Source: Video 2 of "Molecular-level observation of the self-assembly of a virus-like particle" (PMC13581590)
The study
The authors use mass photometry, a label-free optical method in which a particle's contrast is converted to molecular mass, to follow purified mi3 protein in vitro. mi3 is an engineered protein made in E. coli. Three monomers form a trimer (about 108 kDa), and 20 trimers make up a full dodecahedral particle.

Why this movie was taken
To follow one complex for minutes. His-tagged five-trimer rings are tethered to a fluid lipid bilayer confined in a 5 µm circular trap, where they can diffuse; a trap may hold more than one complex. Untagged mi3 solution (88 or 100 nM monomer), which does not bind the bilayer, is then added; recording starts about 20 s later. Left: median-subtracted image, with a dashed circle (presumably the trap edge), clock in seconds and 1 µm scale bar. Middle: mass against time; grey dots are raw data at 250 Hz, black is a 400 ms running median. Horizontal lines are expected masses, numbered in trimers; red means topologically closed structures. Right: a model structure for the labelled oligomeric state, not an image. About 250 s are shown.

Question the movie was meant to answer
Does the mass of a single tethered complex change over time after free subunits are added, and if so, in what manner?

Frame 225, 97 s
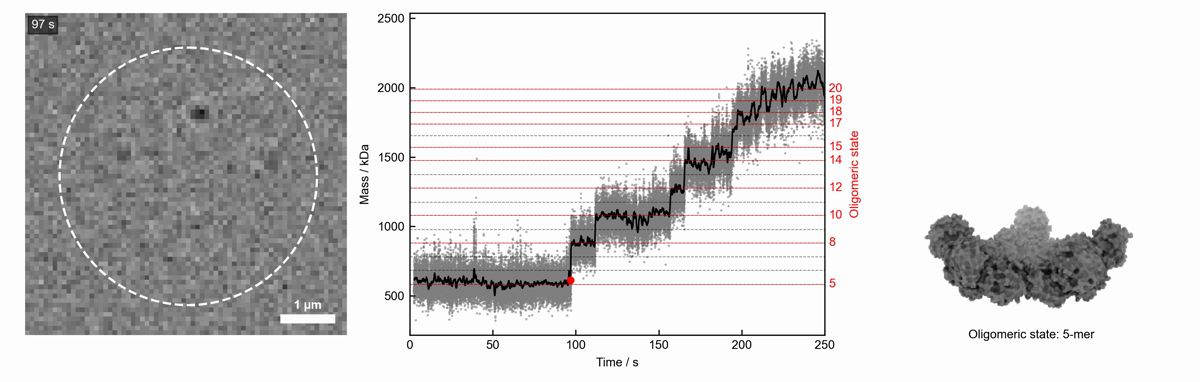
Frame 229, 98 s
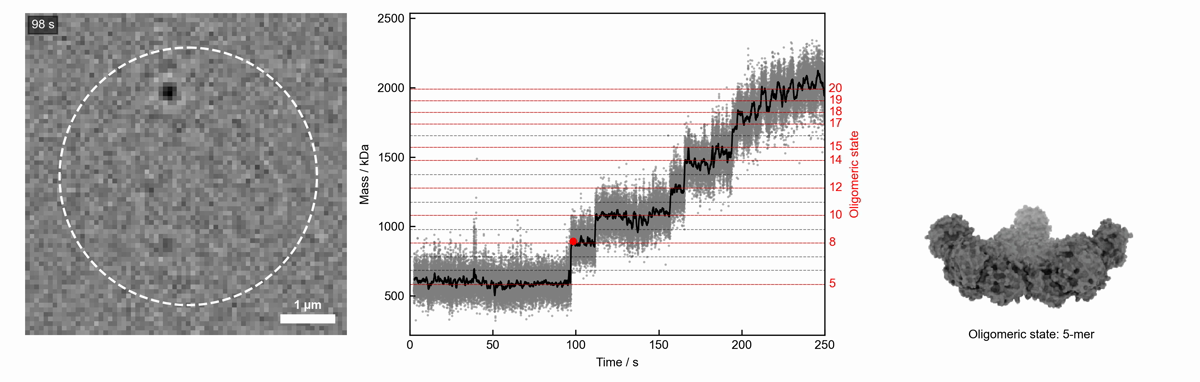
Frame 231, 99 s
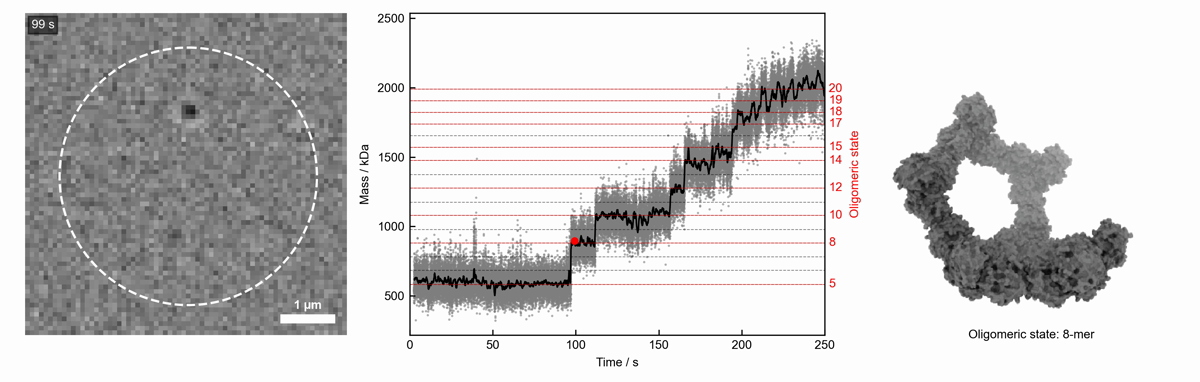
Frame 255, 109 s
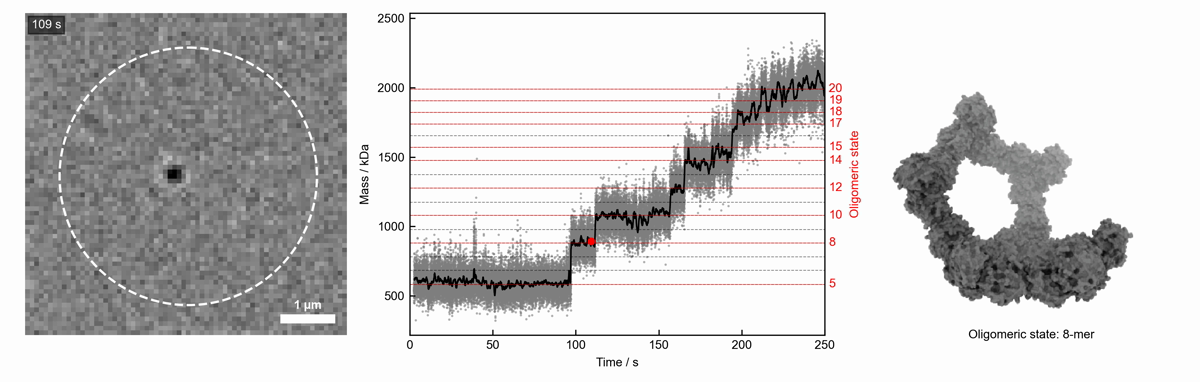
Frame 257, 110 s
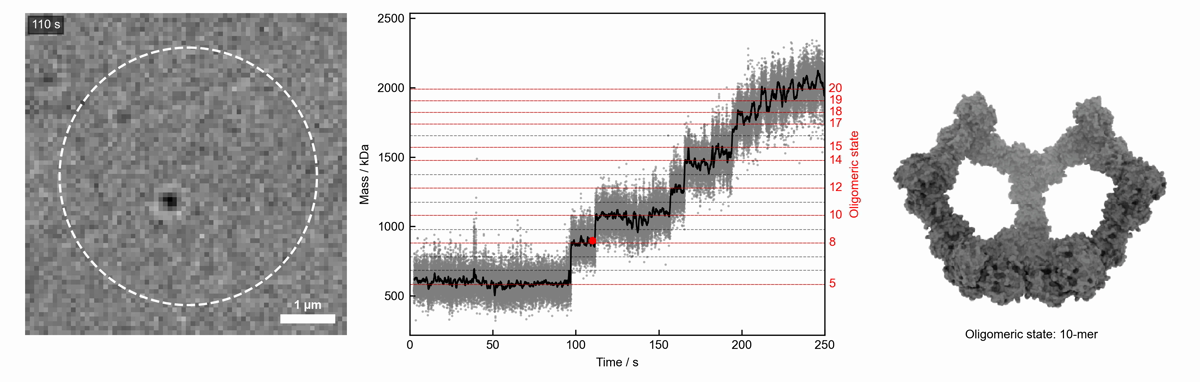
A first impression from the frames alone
Resolved pauses fall on ring-closed sizes and skip the sizes between them. Seen: pauses of seconds or longer occur at 5, 8, 10 and 12, and near 14 and 15. The trace crosses 6, 7, 9, 11, 13 and 16 in about a second or less each. Inference: a trimer held by one contact is not kept, while closing a pentagon locks a group in, so growth behaves like a ratchet set by topology. No lasting fall to a lower closed state appears. The plotted lines mark closed states, but the movie adds that one complex follows them in order. Beyond 15 the wobble is too large to claim this.

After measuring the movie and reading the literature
Growing protein shell pauses at closed-ring sizes
One protein shell followed while it grew paused at sizes where every building block can be held by at least two neighbours and passed quickly through most sizes between; the source paper already reports and explains this, although the pause near 14 blocks is longer than that simple explanation predicts.

A dodecahedral shell of 20 three-armed trimers can grow through thousands of shapes. The first reader saw one complex rest at 5, 8, 10, 12 and near 14 and 15 trimers, rush through the sizes between, and proposed a ratchet set by ring closure. What is missing comes first: only one complex could be measured, mass does not reveal shape, and no weakened-contact control exists in these data. The cause is therefore inferred.

The pauses are real in this complex (1 of 1). I recovered the plotted mass in every frame. A step finder that knew nothing of the expected lines returned levels of 5.2, 8.2, 10.1, 12.1, 14.0, 14.8 and 16.8 trimers, with at most one in-between sample in each of five jumps. Fake 1.3 s plateaus at 6, 7, 9 or 13 were always found; at 11 and 16 the test is weak. Plateaus drift by 25-41 kDa, and a sag toward 9 occurred at the trap edge and is probably optical.

Ring closure is a good but incomplete explanation. Among all sub-shapes of the dodecahedron, 11, 13 and 16 can also be closed. What sets 5, 8, 10 and 12 apart is that their best-bonded forms leave no trimer on one contact, and moving on needs two or three loosely held trimers at once. A model where only singly held trimers leave gives long waits at 8, 10, 12 and 15. It has that rule built in, so it shows sufficiency only, and it overstates the pentamer's wait: 195-516 s against about 70-125 s in the paper.

The claim is in the source paper: abstract, text on this very trace, 25 traces in Fig. S19 and a similar simulation. Three pentamers that never grew are in S20. Nothing of the first reader's claim is new.

One thing does not fit. From 14, one trimer making two bonds completes 15, so the model predicts about 1.4 s; 0 of 143 visits lasted 15 s. This movie rests near 14 for about 16 s. Two other S19 panels, picked by eye, also show two long plateaus about one trimer apart: 3 of 25, the rest unmeasured. Against this, the step here is 74 +/- 13 kDa rather than 94, the looser fit flickers between the levels, and the paper allows 5% mass error. The paper pools 14 and 15. I put slow late sites at 30%. Separating 14 from 15 in all raw traces would decide it.

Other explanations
1. Reader led by the plotted lines (about 3%): line-blind step-finding finds the same levels, and only the first 10 s are aligned to the pentamer mass. But the control is weak at 11 and 16.
2. Preformed groups of two or three trimers dock (about 7%): gives the same +3, +2, +2 jumps, and 0.43 s sampling cannot separate it. Against: solution masses were fitted with monomer, trimer and VLP only; contacts last about 0.65 s.
3. Position, focus or mobility drift: likely (about 80%) for the dip near 9 and the 25-41 kDa drifts; too small for the 186-201 kDa adjusted steps.
4. The 14 level is 15 read low (about 45%): for: 75 kDa step, 5% stated mass error, lower motion in that period (0.52 vs 0.65 um). Against: adjusting for position and motion leaves 74 +/- 13 kDa, above the 25-41 kDa placebo shifts.

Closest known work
Nearest: PMC13581590 (source, opened): same trace, same claim, same mechanism, 25 complexes and a model. Nothing of the first reader's claim is left as new; what remains is only the unexplained pause near 14, which the paper pools with 15.
PMC13232356 (HBV kinetic Monte Carlo, passages opened): cites long-lived intermediates and finds hub states; simulation, different capsid.
PMC3563543 (T1 Brownian dynamics, passages opened): pentamer rings as key intermediates, reversible bonds favour assembly; ring locking imposed by rule; simulation.
Abstract only: PMC13217544 (HBV hexamer closure), PMC7159915 (SV40 assembly on DNA in real time), PMC5613031 (kinetics of closed structures).

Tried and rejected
Closed 11-mers as a real pause: 2 S19 panels rest near 1190-1210 kDa, but simulated 11-mers last 1.5-3.9 s, so a misread 10 or 12 is likelier; not excluded. Near-9 dip as trimer loss: trap edge. Immobility as its cause: motion correlation only 0.08, so distance from the centre fits better. Image check above 12: display saturates. Automatic reading of the other movie's trace failed; eye only. First fake-plateau control failed at 6 by its location rule; corrected. Uniform-phase p of 0.015 and the 1-in-462 figure are after the fact and not used.

